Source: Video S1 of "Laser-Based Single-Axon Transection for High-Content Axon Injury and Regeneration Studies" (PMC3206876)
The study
The authors aim a focused picosecond laser at single axons of cultured RGC-5 cells, a retinal neuronal cell line given a neuron-like shape with staurosporine, then film axons and cell bodies for up to 26 h and track cell body movement with a custom algorithm.

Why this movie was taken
It is the full series for the paper's basic example of laser injury to one axon. Cells are unlabelled and filmed in transmitted bright field at 37°C, in one panel. Typical exposure was 5 s at about 7 nJ per pulse (1.064 µm, 6 ps pulses). A blinking white dot marks the injury site; black marks show the cell body trajectory found by the algorithm. The authors also added text and arrows, including "injury site" in the first frame. Each cell was imaged about every 5 to 10 min; the printed clock reads 852.383 min in the last frame. The first frame has no clock, so whether it precedes exposure is unsure. No scale bar is visible.

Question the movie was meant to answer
What happens to the axon on each side of the laser target, and to the cell body, over the hours after exposure?

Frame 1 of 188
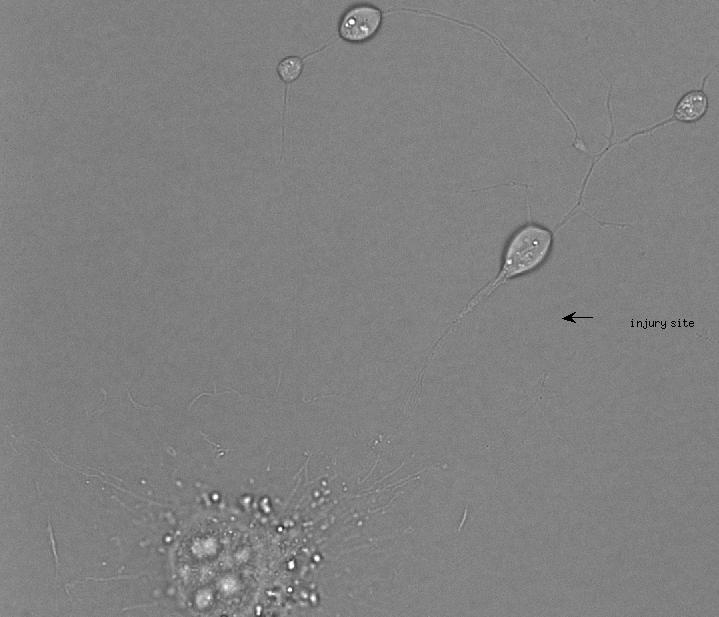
These are RGC-5 cells that staurosporine, a broad kinase inhibitor, has pushed into a neuron-like shape with long thin processes. In neurites generally, microtubule bundles carry the shaft and serve as tracks for cargo from the soma, while actin drives the growing tips and adhesions hold them down. Because neurites also pull, cutting one should test a balance of tension, along with membrane resealing, survival of the piece cut off from the soma, and regrowth from the stump.

The large flattened cell is probably the owner of the target. It holds a broad rounded region with bright bodies, likely a nucleus with nucleoli, ringed by vesicles and fine fibres. The oval central body is only about half as wide as that region and shows no nucleus. It tapers into a thick process that thins and splits into fine strands toward the large cell, while a thinner branched process at its opposite pole meets a long curved neurite and another small body. I read these small bodies as swellings along the large cell's axon and branches: in other cells of this study, cut-off axon swellings round into the same granule-filled ovals. Without a nuclear stain, separate small cells remain possible.

The thick process is the likely target, although the arrow stops short of it. No break is evident there, but without a clock this frame cannot be called pre-injury with certainty.

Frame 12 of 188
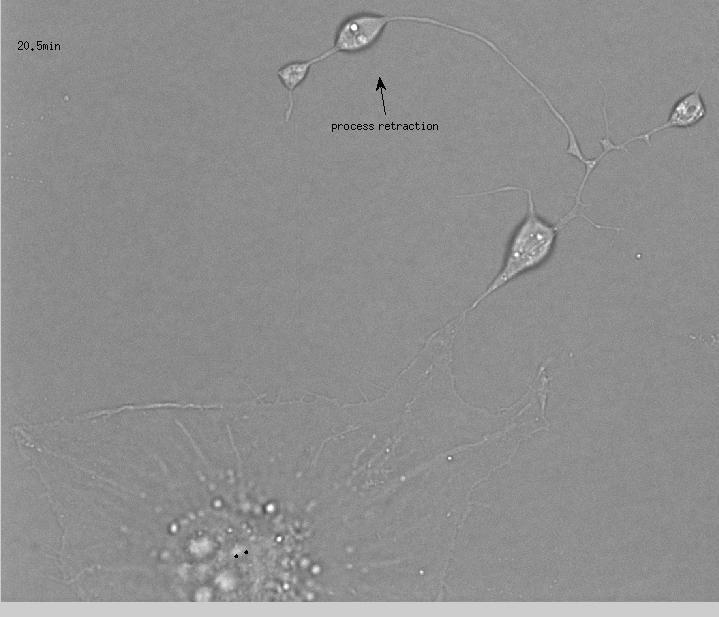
The process between the large cell and the central body is giving way at the laser target. At clock zero the granular shaft from the central body already tapers at the mark, and by 20.5 min it ends there in a narrow tip, with only thin, splayed strands continuing toward the large cell. Local cytoskeletal damage followed by recoil would explain this, but a residual thread may persist and a focus change hampers comparison with the first still, so complete transection is unproven. If it is cut, the central body and everything beyond it are the piece isolated from the nucleus.

The central body has become more angular and moved only slightly toward its opposite neurites, consistent with a small shift in tension. The other small bodies also became angular, so this is not specific to the target. The small upper body's free process is about half as long as in the first still. It is now in better focus, so the loss is probably real and may belong to the authors' "process retraction".

The large cell's edge now traces concave arcs between anchor points, probably the rim of a thin, tensed lamella that was out of focus before. The tracking marks lie on this cell, which suggests the authors followed it as the injured cell.

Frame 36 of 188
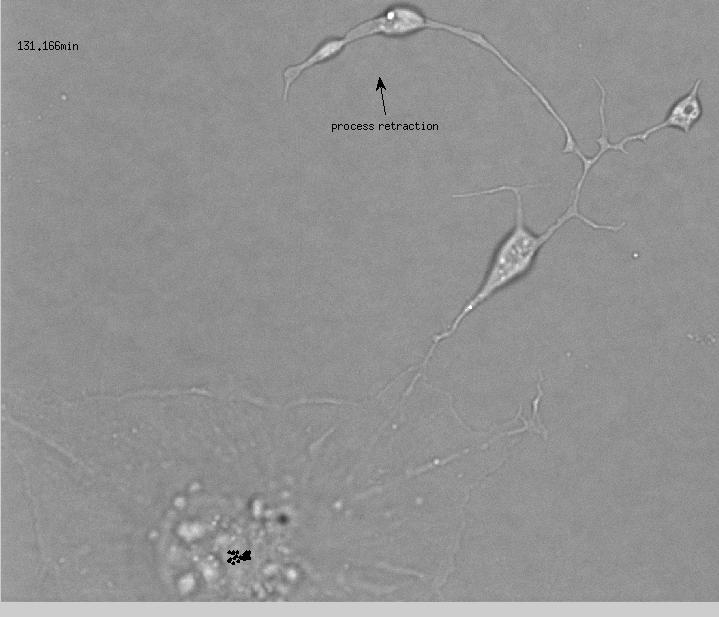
The isolated side regains, or has kept, a continuous process through the injury mark. The weak tip of the previous note is replaced, from about 47 min, by a shaft that runs past the mark to a small node and splits toward the large cell. Regrowth along surviving strands, or refilling of a damaged but uncut process, could explain this; complete transection now looks less likely. From about 40 min the central body also shifts steadily toward the injury, covering roughly a quarter of its length by 131 min, while its opposite neurite lengthens and thickens. This suggests tension has returned on the injured side.

The two upper bodies glide toward the shared junction as the neurite ahead thickens, probably pulled by it as cytoplasm retracts along the arbor. The small one leaves a tail anchored near its old tip, so the earlier shortening was followed by movement of the swelling itself.

In the large cell, a ring-like vacuole appears near the margin and travels inward to the perinuclear vesicles, growing smaller. This suggests macropinocytosis and active transport, as expected of a living cell. The tracking marks stay clustered there, so its body hardly moves.

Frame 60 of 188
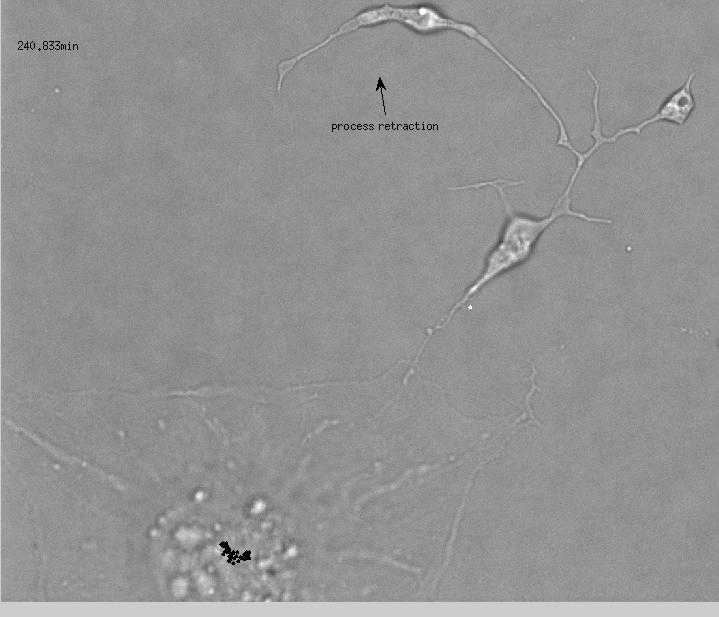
The central body now draws back from the injury. After holding its forward position until about 190 min, it shifts slightly toward its opposite neurites and bunches up, reversing the earlier drift, while the shaft between it and the node thins and becomes beaded. The node itself hardly moves, so the process is probably anchored there; it stays traceable to the large cell's edge, giving no new evidence of a complete cut. Beading can signal cytoskeletal damage in an isolated axon, but stretching or emptying of a thin neurite would look similar.

The small upper body glides steadily along its path until it abuts the one ahead, which also advances. Its tail tip stays fixed, so the tail lengthens: the swelling is moving along the neurite rather than its tip being withdrawn. Fusion cannot be judged.

The large cell keeps ruffling, and another ring forms at its margin, but its fate is unclear. The tracked path lengthens about as much as the whole field drifts, so its body shows little real migration; the same drift leaves the injury mark beside the process.

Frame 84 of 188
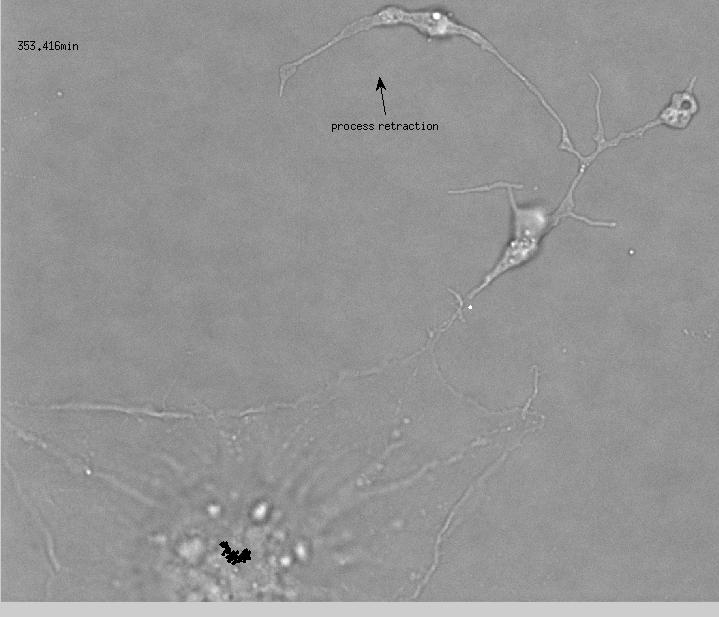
The central body keeps drawing away from the injury until about 315 min and then holds still, having given back about half of its earlier advance. From about 278 min a smooth, thin web spreads between its side neurite and the junction neurite, while granular organelles stay packed in the half facing the injury. From about 330 min fine spurs fork off the shaft beside the mark, changing shape through 353 min. They are probably actin-based filopodia or an early sprout, so this piece still has working actin, but they do not establish regeneration. The strand beyond stays thin but remains fixed at the same node, which supports lasting anchorage there; it can still be traced to the large cell's margin.

The abutting upper bodies creep forward much more slowly, their tail tip still fixed. The body at the far end of the junction becomes rounded and lobed after 335 min, suggesting contraction, perhaps blebbing.

The large cell's margin ruffles back and forth, with small vesicles repeatedly just behind it, consistent with continued membrane uptake. Its tracked path barely grows.

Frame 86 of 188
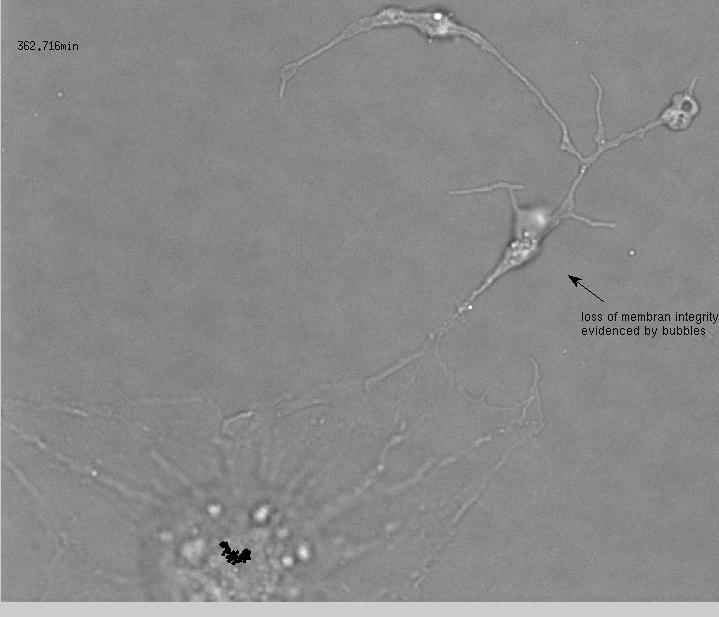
The authors label this moment "loss of membrane integrity evidenced by bubbles" at the central body, but the body changes little over these nine minutes. It keeps its outline, packed granules and attached neurites, with no visible collapse or spill of contents. The swelling between its neurites is bright and blurred, so it probably rises above the focal plane, and its bright spot sharpens slightly. I earlier called this a thin web, but a bleb, where membrane lifts off the actin cortex, now seems at least as likely. In another axon cut in this study, the isolated swelling grows a similar pale bulge. Blebbing can accompany dying or reversible stress [PMC10329692]; showing leakage would need a dye.

At the injury, the longer spurs are gone within about five minutes, leaving a small stub. That speed fits transient filopodia and weakens the case for a regenerative sprout.

The large cell remodels its margin: its thick edge folds fade or break up and new short folds appear, consistent with continuing ruffling. Where the injured process meets this edge, a thicker segment now ends abruptly with only a faint strand beyond, so that connection may be weakening.

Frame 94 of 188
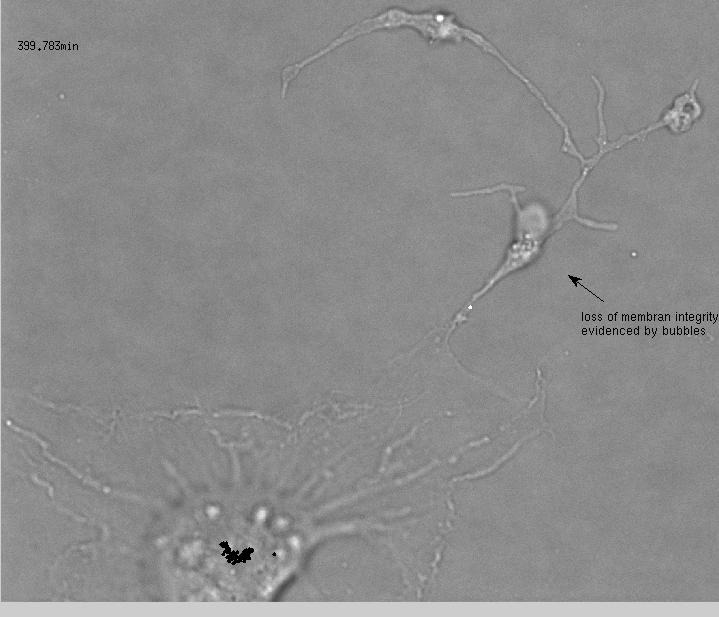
The isolated piece is losing its continuation through the injury. The thicker segment that reached toward the large cell fades within about 15 min, leaving a bright knob just past the mark with fine strands beyond, one curving to the large cell's corner. From about 395 min the knob starts to slide toward the large cell while the central body stays put. Withdrawal of cytoplasm along a thin, still-attached tube, or delayed degeneration, would explain the fading, and traction on the remaining strands would explain the sliding. The swelling on the central body becomes a smooth, rounded dome while granules stay packed below, which favours a bleb over a web. The body and its other neurites persist, so lysis is not shown.

The large cell first gathers its margin into a long continuous fold, which breaks into fine, jagged pieces after 386 min. Then a sharp, concave edge appears beside its body and nearby fibres thicken, while side margins become kinked and beaded. This suggests actomyosin contraction and local detachment, though not yet death; its onset with the knob's movement fits a pull passed along the strands. The tracking mark jumps at the end, probably reflecting this shape change rather than migration.

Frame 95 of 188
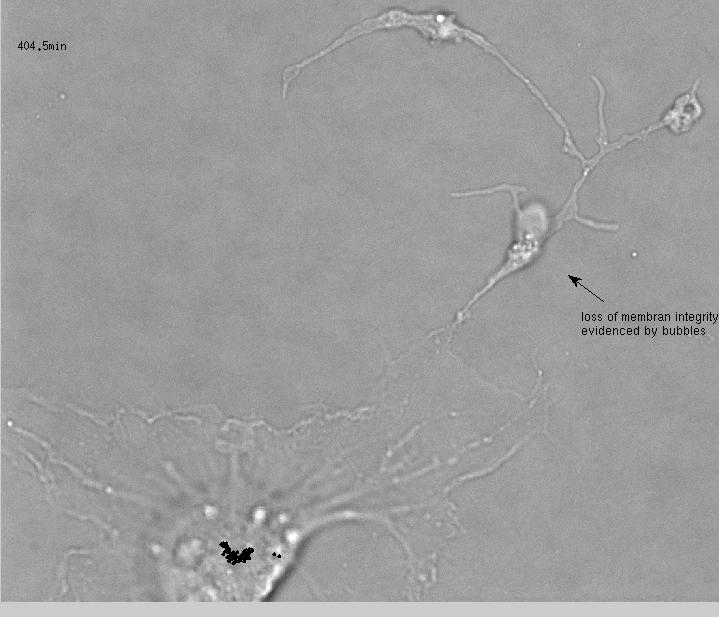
The large cell continues to contract on one side while its opposite lamella keeps ruffling. The concave edge beside its body thickens and moves a little farther into the cell, now sweeping outward as one smooth arc to a ragged, beaded margin. An actomyosin cable drawing in a poorly attached lamella would produce this shape; a tear in the sheet is also possible. Along the front, the long fold breaks into wavy segments within about five minutes, and the ridge behind it is reshaped into a box-like fold. That could be a ruffle closing over fluid, but no internalized vesicle is seen yet. Continued remodelling argues against outright death. The new tracking point falls beside the last one, so the jump persisted, consistent with the altered cell shape.

The central body keeps its dome, packed granules and neurites. Its injured end is still the small bright knob with fine strands beyond, and the curved one toward the large cell is fainter, so the link remains tenuous.

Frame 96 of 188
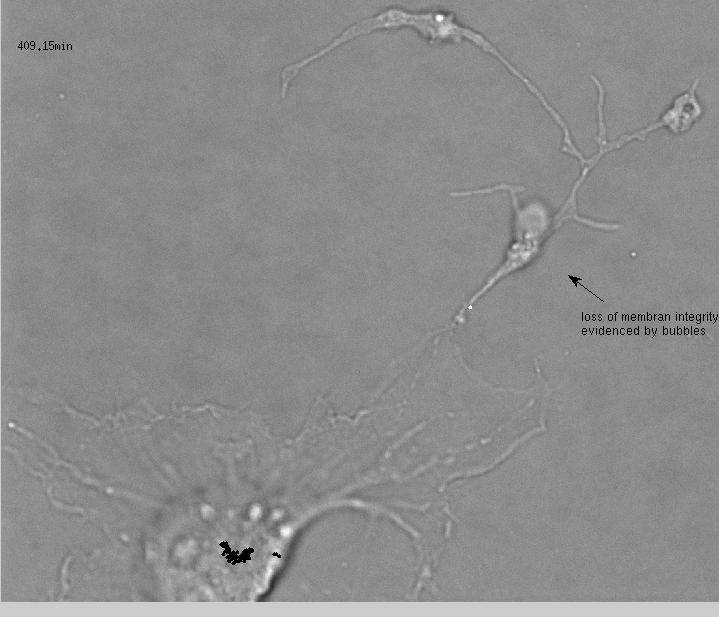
The large cell is losing the continuity of its front while its contracted side keeps drawing in. The long ruffle of the previous frame has broken into separate short segments, and between them the visible fold dips toward the cell body. Local withdrawal of the lamella would explain this, but the thin sheet may persist there without a raised fold. The box-like fold has flattened to a faint trace with no vesicle left behind, so it probably collapsed rather than sealing over fluid. The concave edge advances a little farther inward, and the nearby perinuclear vesicles shift the same way, as expected if actomyosin tension is pulling the body from that side.

The central body keeps its dome, granules and neurites. From its knob, fine strands still run toward the large cell's front, and the curved one to its corner is clear again and more bowed. Its earlier fading was therefore probably a matter of visibility, not detachment; the bowing suggests slack, and continuity of cytoplasm cannot be judged.

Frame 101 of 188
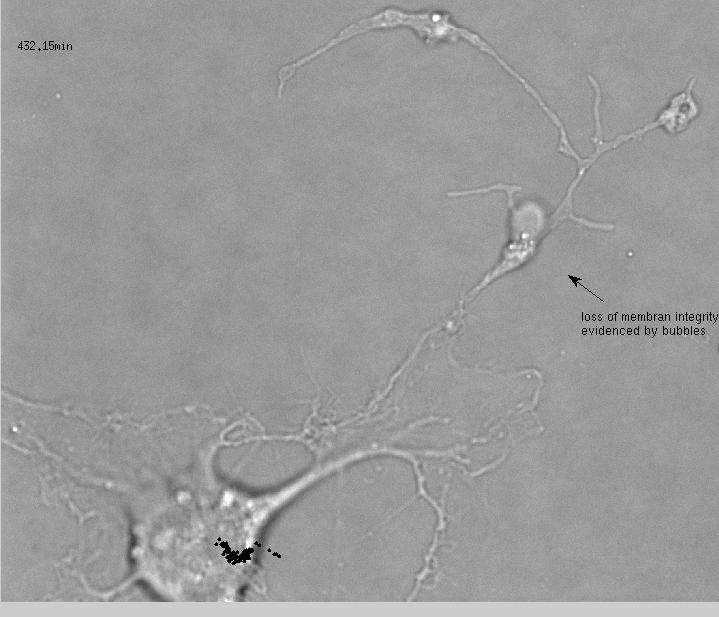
The large cell is opening its lamella and collapsing into a compact body with arm-like extensions. A gap appears in the front sheet by about 423 min and widens over the next ten minutes. Its smooth, concave inner edge suggests tension along an actomyosin rim, while the old margin survives as a thin bridge across the top. Fine lines crossing the gap are probably retraction fibres. By 432 min the opposite flank is also scalloped and the body more sharply outlined, so contraction is no longer one-sided. Local tearing or adhesion loss could start such a gap; its rounded growth favours active or elastic retraction, and neither proves death.

Strands between this cell and the knob at the injury thicken into a beaded cord, first clearly near the large cell, where folds gather into a knot. Since these strands lie on the nucleus side of the cut, lamella bundling around them, refilling or outgrowth from the large cell's own stump could all contribute. Meanwhile the knob slides farther toward the large cell, and the shaft between it and the central body thins and splays into fine threads. The link is physically strong enough to pull, but cytoplasmic continuity remains unproven. The central body keeps its dome and neurites.

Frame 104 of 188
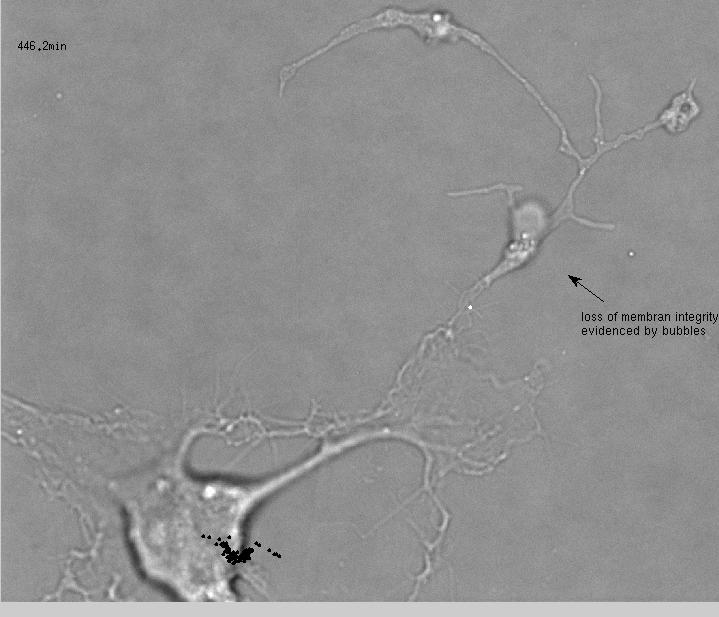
The large cell is retracting further, and its body is now being drawn away from the injury. Between about 437 and 441 min, the arm on its far flank loses its visible connection to the body, leaving branched remnants outside a smooth, steep edge. The perinuclear vesicles and newest tracking points shift toward that flank, so the track now probably includes some real body movement. The gap lengthens the same way while the thick front arm straightens and narrows, as expected if contraction pulls the body toward its remaining anchors.

The collapsing front breaks into a fine mesh as its corner folds fade. Thin fibres fan out from the bridge, probably retraction fibres left by withdrawing membrane, although filopodia would look similar.

At the injury, the beaded cord loosens into separate strands with fine side fibres, and the bright knob is dragged still farther toward the large cell. Remodelled membrane from the large cell's side would explain this better than a refilled axon. The pull therefore reaches the cut end of the isolated piece, but not the central body, whose dome and opposite neurites hardly move; the splayed threads between them probably stretch instead.

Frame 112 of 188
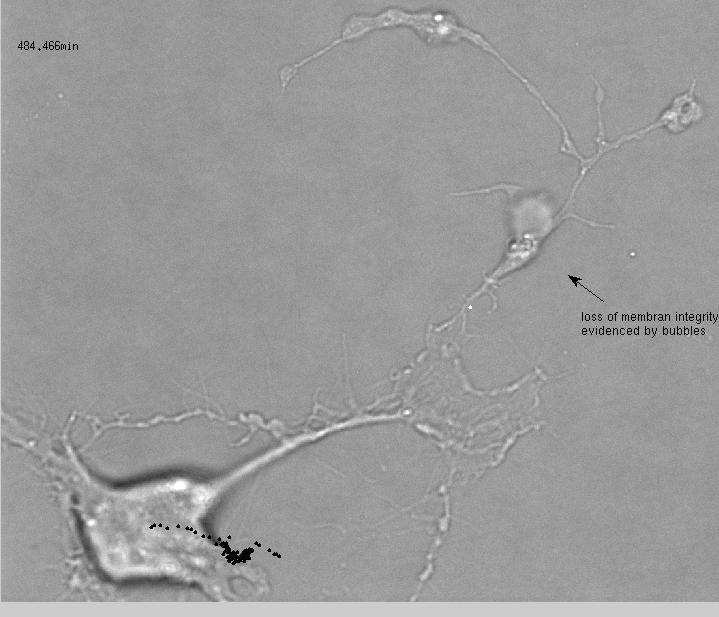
The large cell turns its collapse into directed movement, its body travelling steadily away from the injury and paying out a long trailing process behind it. Body and vesicles shift together and the track advances in fairly even steps, so it reports real translocation of the injured cell. The thick front arm straightens and narrows into a taut tail, while its curved side branch thins, beads and loses its thick connection near the mesh. The bridge over the gap also becomes a beaded thread. Actomyosin pulling toward anchors on the far side, with the rear adhesions still holding, would explain this. Such coordinated motion argues against simple death, though passive recoil may contribute.

The knob keeps sliding toward the mesh until it is about half a body length from where it began, and the strands around it become thin, beaded and patchy; stretching or degeneration could do this. The thick shaft of the isolated piece now stops short of the mark, and from about 465 min it puts out short, hooked side branches there. They may be filopodia or an early sprout. The central body stays put, with its dome broader and more blurred. By the end the small upper body also inflates into a smooth, pale bulge, so swelling now affects more than one part of the isolated arbor.

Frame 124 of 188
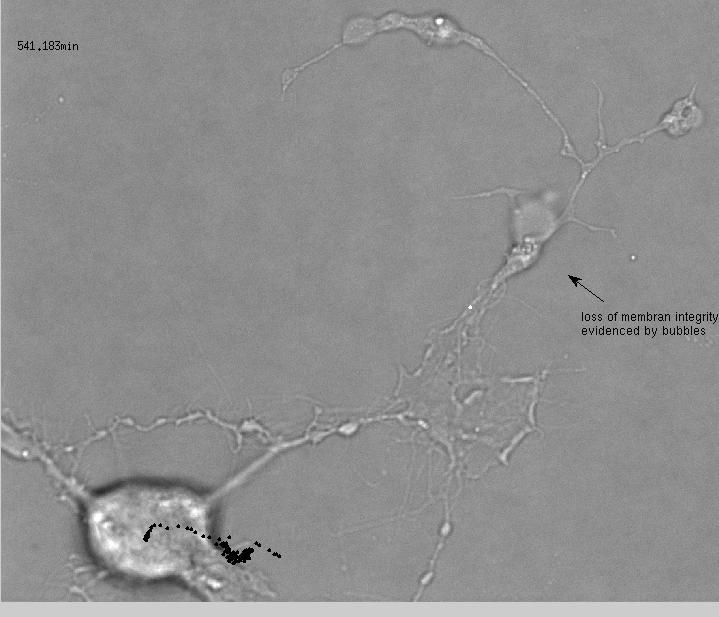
The large cell is stalling and rounding up, held between two processes. Its ragged far flank gathers into a single thick process while the body becomes a compact oval with sharper edges. The track soon bends and its points crowd together, so the directed travel of the last note did not last; recoil toward a new balance of tension now looks likelier than sustained migration. The trailing arm stays straight near the body but thins and kinks where the beaded bridge meets it, and bright swellings appear further out. Uneven withdrawal of cytoplasm or transported packets could produce these, as could degeneration. The mesh still reshapes its thick folds and carries fine side fibres, as expected for a part still joined to its nucleus and supplied with energy and actin.

By 494 min the central body bears a smaller second bulge beside its dome, and it persists; the small upper body becomes a rounded pale ball over the same period. Paired blebs on separate swellings suggest general failure of volume control or cortex in the isolated piece, without showing leakage. The hooked branches disappear, then several strands link the shaft past the injury to the mesh by 541 min. Sprouting from either side or membrane remodelling could explain them, so reconnection remains unproven.

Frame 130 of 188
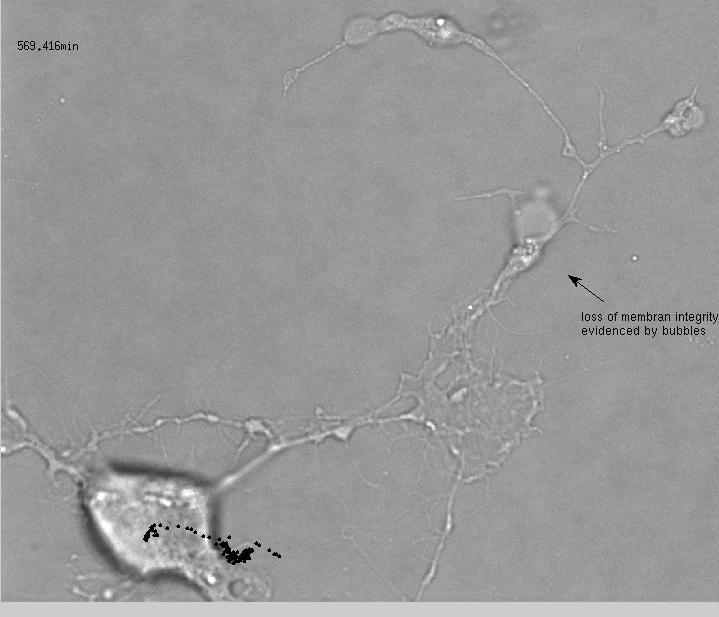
The large cell stops rounding up and is pulled into an angular shape between its attachments, with little net travel. Its sides straighten, and from about 560 min the steep edge beside the far process is interrupted. By 569 min that corner looks flatter and paler, as expected if the body is locally re-spreading, although detachment and relaxation there could look similar. The far process meanwhile thins and becomes knobby with short side projections, probably as cytoplasm drains into the body. The new tracking points stay clustered, so the stall holds, but the rounding I described was only temporary.

In the trailing arm, the largest swelling keeps its place and becomes angular with short spurs, rather than multiplying into rows of fragments, which argues against progressive degeneration. The mesh loses its thick margin folds and becomes a rounder, finely serrated network, so its remodelling continues.

The central body keeps its dome, the smaller bulge and packed granules, and the small upper body stays swollen. Strands past the injury rearrange but still reach the mesh, with no clear outgrowth that would identify a regenerating axon.

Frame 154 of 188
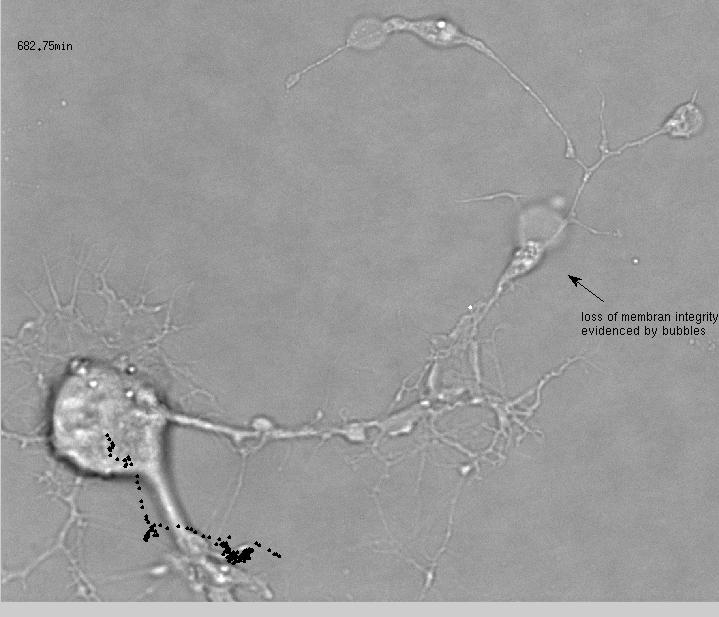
The large cell breaks its stall and migrates toward the beaded bridge, led by a newly grown fan of fine, branching protrusions. The fan is present by 588 min and spreads ahead as the body advances quickly until about 625 min, pauses, then creeps forward again. Actin-driven protrusion and new adhesion in front, with contraction behind, would explain this and weakens my recoil reading. The tracking marks follow this real movement. Bright vesicles first gather at the front, then disperse, while the body's rear narrows into a stalk still anchored to a ragged patch, as expected when rear adhesions release slowly. In another recording of this study an injured cell likewise leaves behind a meshed stump and moves off.

The arm swings with the body and appears to merge with the bridge. After 625 min the mesh gathers into thicker cords, and by 683 min a branched arm reaches past its old margin. Cords also link it to the shaft of the isolated piece; bundling or sprouting from the large cell's stump could produce these, so axon regeneration remains unproven. The central body stays put with both bulges and its granules, showing no visible lysis.

